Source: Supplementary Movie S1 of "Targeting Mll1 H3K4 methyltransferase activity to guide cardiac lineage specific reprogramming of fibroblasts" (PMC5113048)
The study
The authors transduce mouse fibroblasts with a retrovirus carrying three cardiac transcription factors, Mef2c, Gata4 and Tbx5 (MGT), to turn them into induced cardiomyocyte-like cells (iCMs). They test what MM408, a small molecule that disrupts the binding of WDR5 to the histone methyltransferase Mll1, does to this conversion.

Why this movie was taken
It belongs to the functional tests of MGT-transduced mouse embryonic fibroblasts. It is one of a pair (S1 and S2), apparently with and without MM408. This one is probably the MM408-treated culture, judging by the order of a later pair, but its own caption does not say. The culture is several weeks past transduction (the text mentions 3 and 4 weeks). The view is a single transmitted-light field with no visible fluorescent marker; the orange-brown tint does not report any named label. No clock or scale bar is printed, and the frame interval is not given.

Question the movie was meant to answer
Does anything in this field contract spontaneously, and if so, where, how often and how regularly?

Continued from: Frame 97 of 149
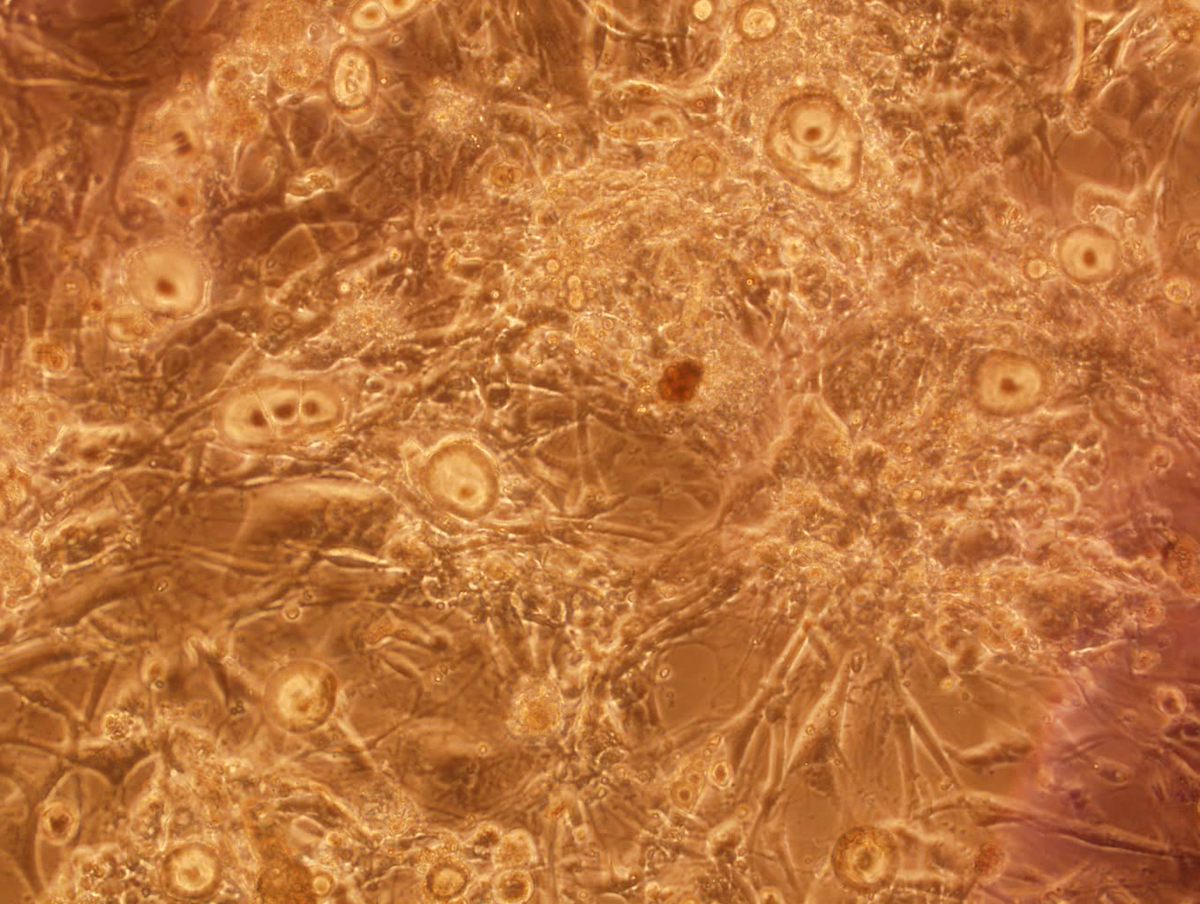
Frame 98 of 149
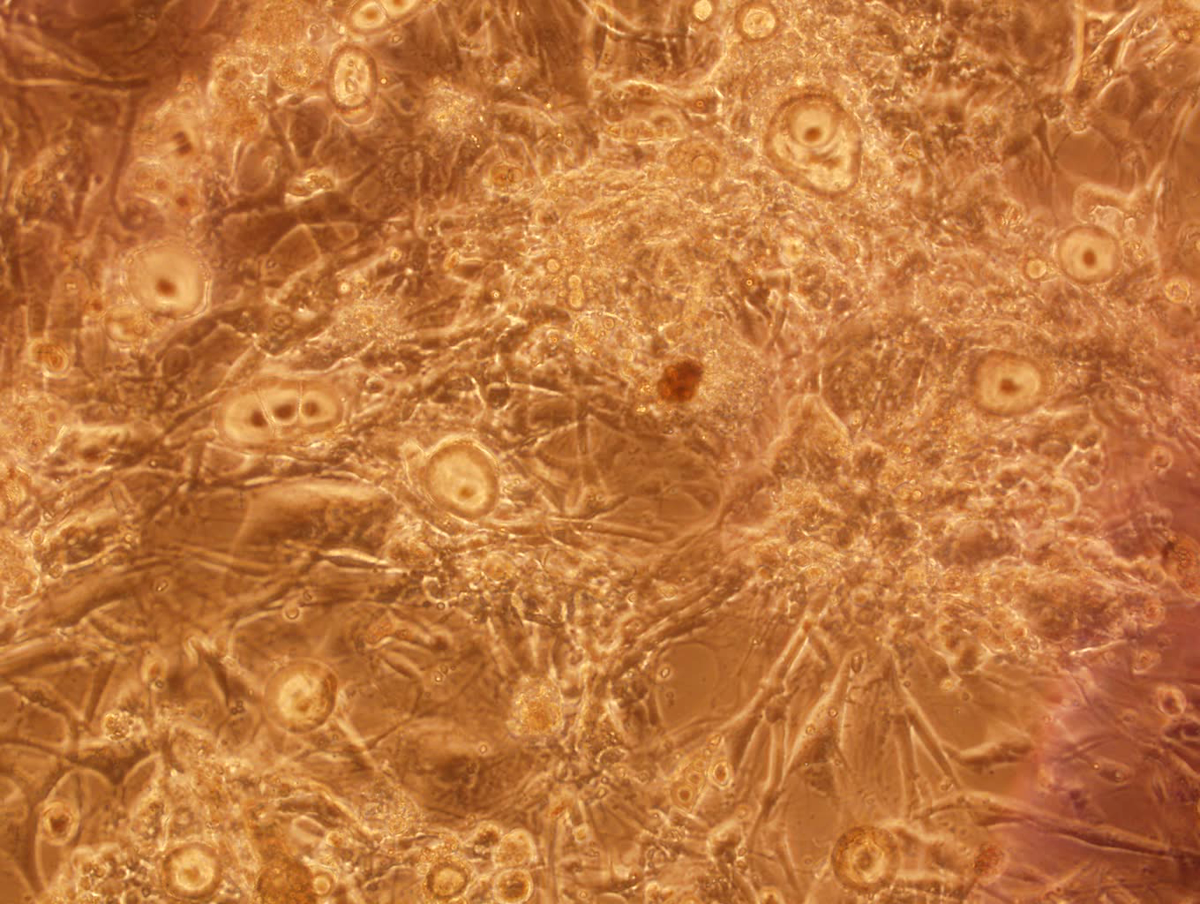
The beating tissue moves only modestly over this single step. The granular sheet shifts by about 1% of a large rounded cell's diameter, and the strand and tapered junction by slightly less, while the fan and the large rounded cell hold their places. The layer brightens a little everywhere, which accounts for its crisper look but not for motion confined to these sites.

The sheet and strand are probably near a turning point or in the slow part of their cycles, since both move much more in other steps. The pigmented clump hardly moves, so little force is crossing the thin area now. A quiet step like this is one phase of a beating culture, not evidence that its cells lack sarcomeres or a trigger.

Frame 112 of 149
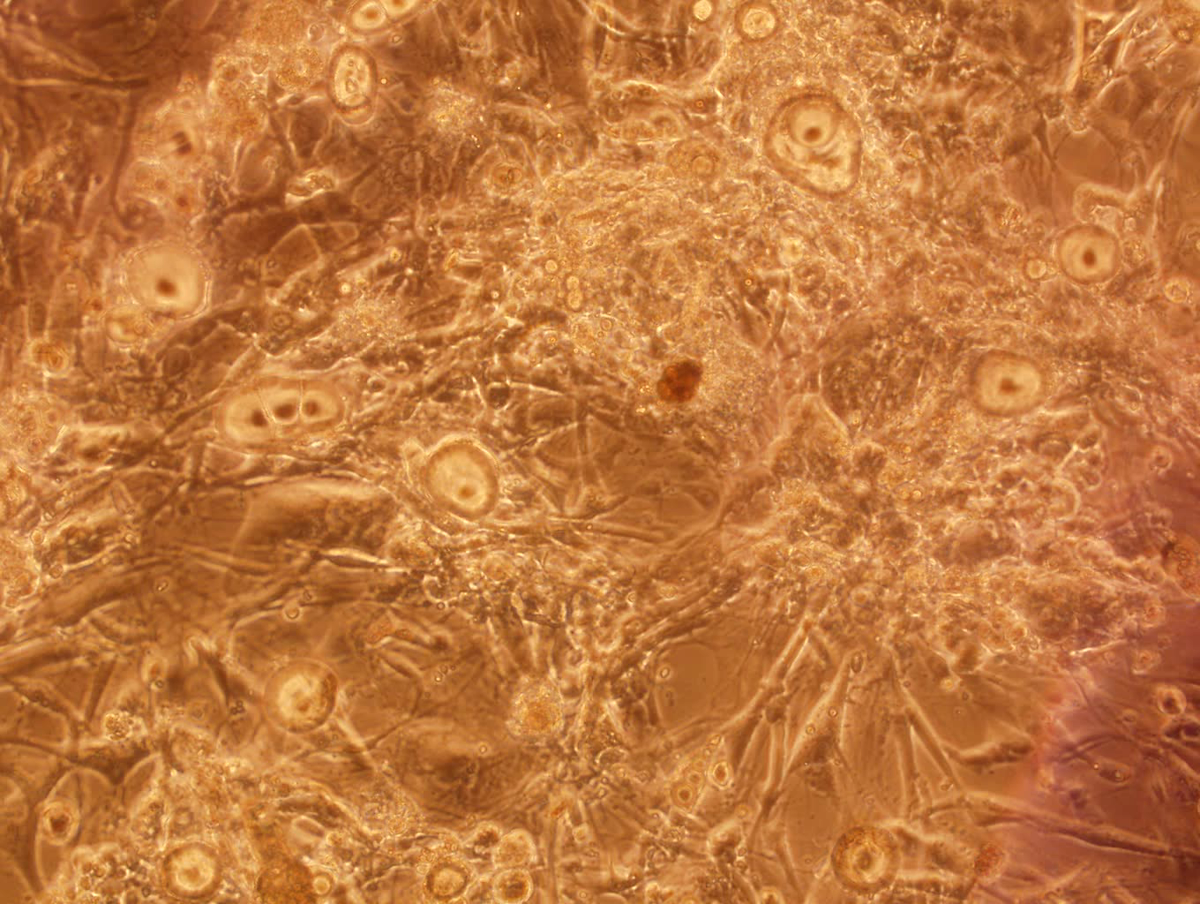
The granular sheet contracts clearly as the interval ends. Into frame 112 its centre and the strands beside the three-inclusion body move toward each other, each by about 2% of a large rounded cell's diameter, so the tissue between them shortens. The strand at the granular patch beats on its own schedule, with a pull near frames 103 to 104. The small spot by the oval moves around frames 103 and 107, its timing less even than before.

That unevenness may come from the spot's own trigger, from stretch imposed by its neighbours, or from sampling too coarsely. The fan of processes is still unloaded. Contraction in this culture is therefore patchy: a few groups have a trigger and usable sarcomeres, while much of the surrounding layer is carried or stays still. How many cells have switched on cardiac genes without beating can't be judged in transmitted light.

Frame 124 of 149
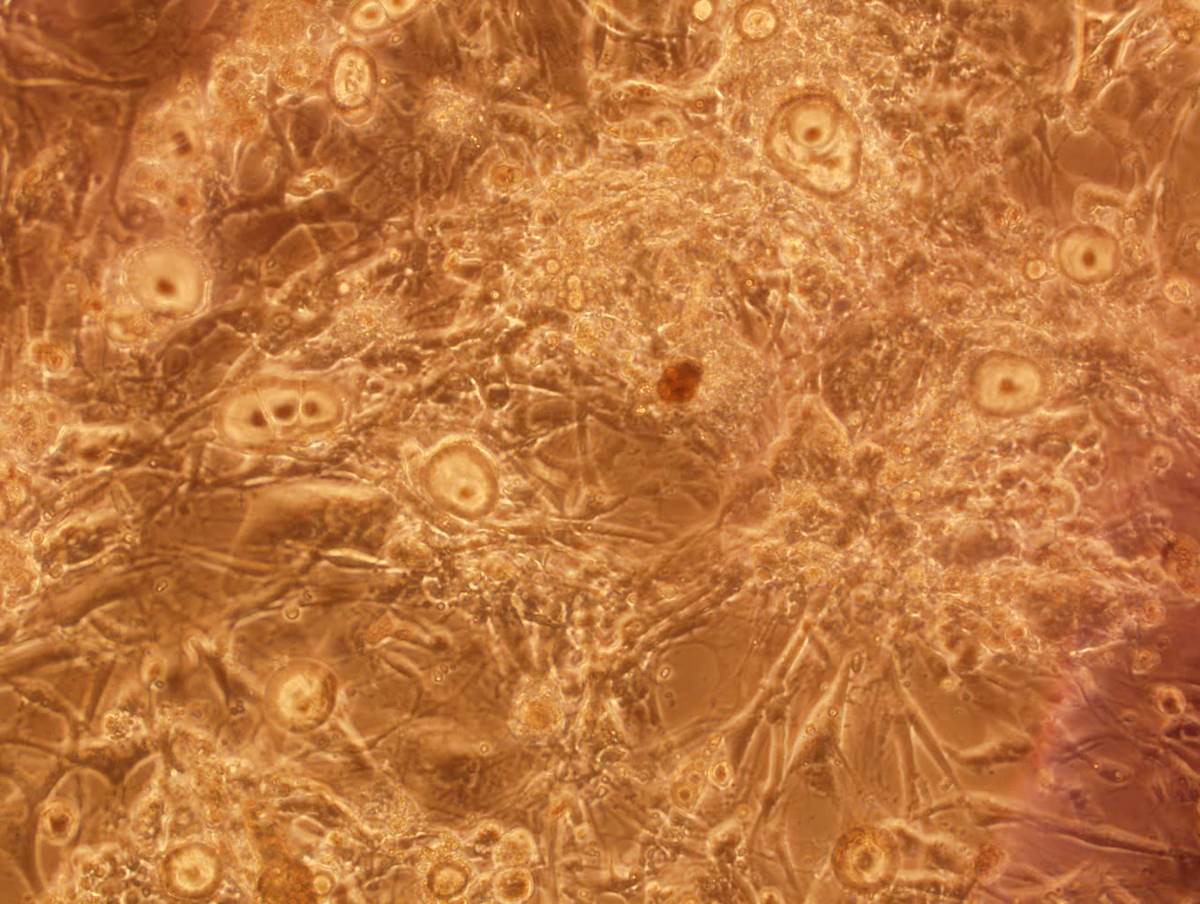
The sheet relaxes in frame 113, with the two sides that had converged moving apart again, and other groups take their turns. The strand gives one of its largest pulls at frame 122, shifting by about 4% of a large rounded cell's diameter and carrying the clump about 1%. At frame 124 the tapered junction and the granular column on the strand's far side move toward each other while the small spot beats, and the mottled oval is nudged.

The oval lies between the spot and the patch, so it is probably being towed; nothing shows that it shortens itself. The spot also beat around frames 115 and 119, close to its usual spacing. Both large contractions and their fast changes of direction persist late in the movie, so there is no clear run-down of triggers or force.

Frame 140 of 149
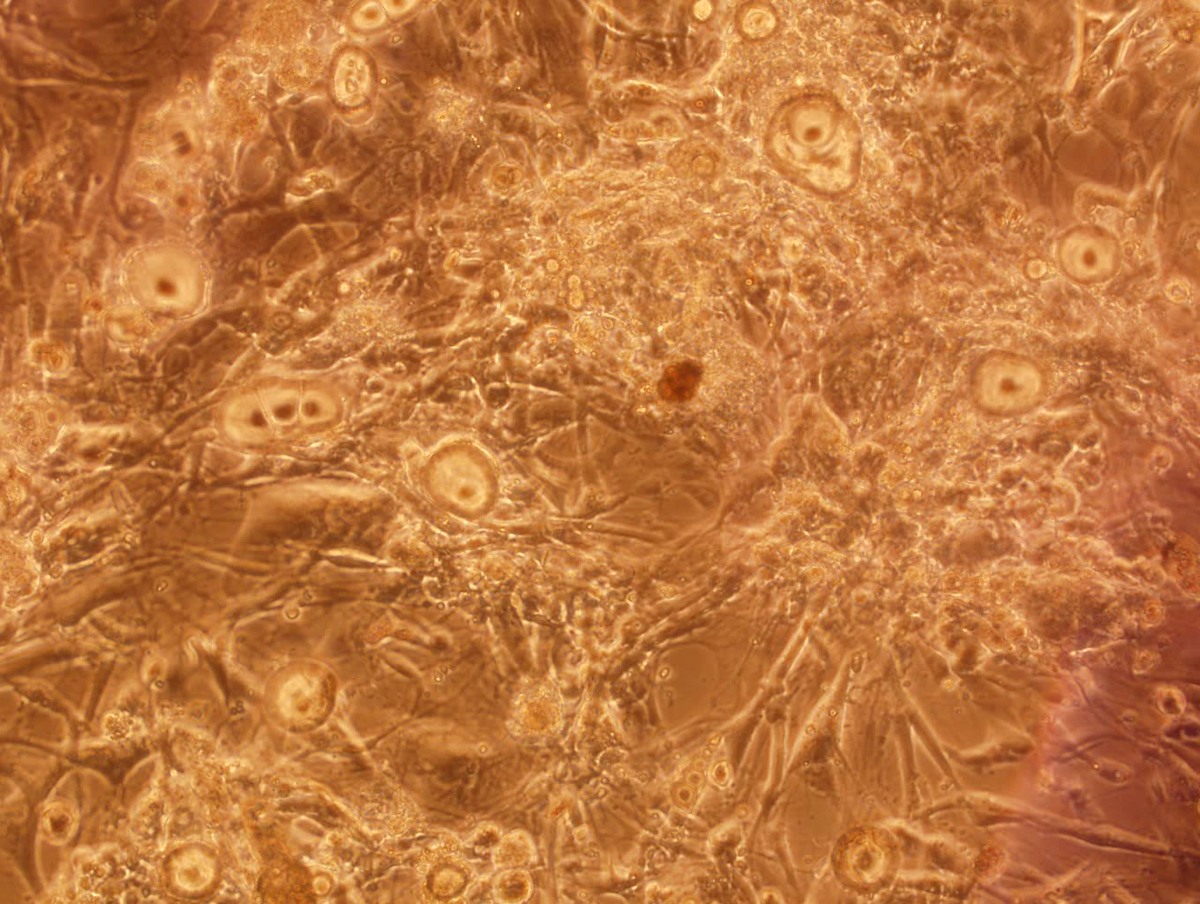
The strand beats fast and hard through this run. The junction and column that converged at frame 124 spring apart in 125, and from about frame 133 the strand is displaced on every second frame, with some of its largest excursions around frame 137. A rhythm that alternates at this spacing lies at the limit of what the recording can follow, so beats may also be hidden between frames.

The small spot beside the oval keeps a slower rhythm, around frames 130 and 136, and the granular sheet twitches separately. The rounded bodies farther away and the fan hold nearly still, so the movement is local. Beating alone does not identify the culture: other work reports spontaneous contraction with MGT alone and more of it when Mll1 is inhibited [PMC5636745], so a beating field could come from either arm.

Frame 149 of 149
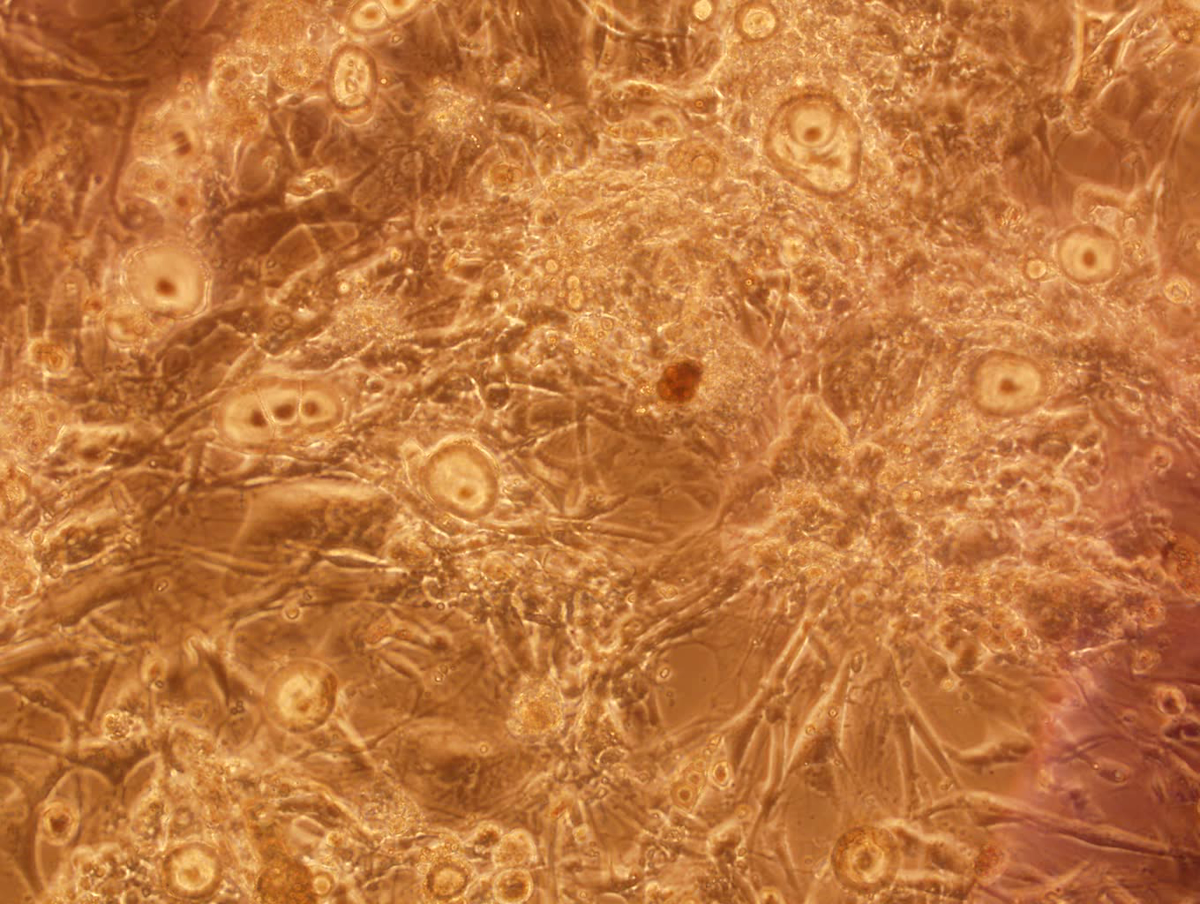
The culture ends still beating. At frame 141 the tapered junction and the column beyond the strand are drawn together again and part in 142. The strand alternates on every second frame through 147, the sheet twitches at the last step, and the small spot beats around frames 143 and 147.

For the movie's question: yes, this field contracts spontaneously, in at least three places. The granular sheet beside the clump beats with an uneven pattern in which a spacing of about 2.8 frames recurs. The strand alternates about every two to three frames, at the limit of sampling. The small spot is slowest and steadiest, about once every 5.6 frames, though less even in the second half. Their different timing implies several separate triggers with little shared excitation. The thin cells and clump are towed, and the fan of processes hardly moves. The rates can't be given per minute because the frame interval is unknown, and neither the treatment nor MM408's effect can be read from this one field.

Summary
Mef2c, Gata4 and Tbx5 can push fibroblasts toward a cardiac state. To beat, a converted cell needs a spontaneous trigger, calcium release and aligned sarcomeres, and must pull hard enough to move its neighbours. Here several cell groups do so from the first frames to the last. A granular sheet beside the pigmented clump, a thick strand joining the thin central area to the granular patch, and a small granular spot beside a mottled oval each shift and recoil. The displacements are small, mostly 1 to 3% of a large rounded cell's diameter, and about 5% at the strand's strongest (frames 8 to 10). At several beats, tissue on the two sides draws together and then parts, as at frames 112 to 113 in the sheet and 124 to 125 along the strand. Thin cells and the clump are towed with the strand, while the fan of long processes hardly moves. Beating is therefore local, and much of the layer is passive.

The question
Yes, this field contracts spontaneously, in at least three places. The small spot is the most regular, with 26 excursions from frame 6 to 147, about one every 5.6 frames, varying by about one frame and less even in the second half. The strand is faster: part of it and the column beyond alternate about every 2.1 frames, and the end near the granular patch about every 2.8. The sheet is uneven, with a recurring spacing near 2.8 frames. The faster rhythms approach the limit of sampling, so true rates could be higher, and the unknown frame interval prevents beats per minute. Sheet and strand are not in step. The partner movie, and a later pair captioned with and without MM408, also contain moving foci, so beating in one field identifies neither the treatment nor MM408's effect.

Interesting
First, neighbouring groups keep separate rhythms although the tissue connects them. Each probably has its own trigger, with poor electrical coupling across unconverted cells. I am confident that the sheet and strand differ in timing, but only moderately confident of the cause. Faster recording with calcium imaging and connexin 43 staining would test it; blebbistatin should stop the motion but leave the calcium pulses.

Second, the spot's period of about 5.6 frames is close to twice the 2.8-frame spacing in the sheet and at one end of the strand. This could reflect a spot that answers every second impulse, or coincidence and sampling. My confidence in a link is low. Pacing one group while recording the others at a higher frame rate would tell.

Third, large refractile cells with dense inclusions are scattered through the layer and do not visibly beat themselves. They could be vacuolated, degenerating or lipid-storing cells. Other work reports that MGT also induces adipocyte genes and that Mll1 inhibition suppresses this [PMC5636745], so a fat-like fate is worth checking, but I am unsure of their identity. Oil Red O, viability and nuclear dyes with cardiac troponin T staining would help.

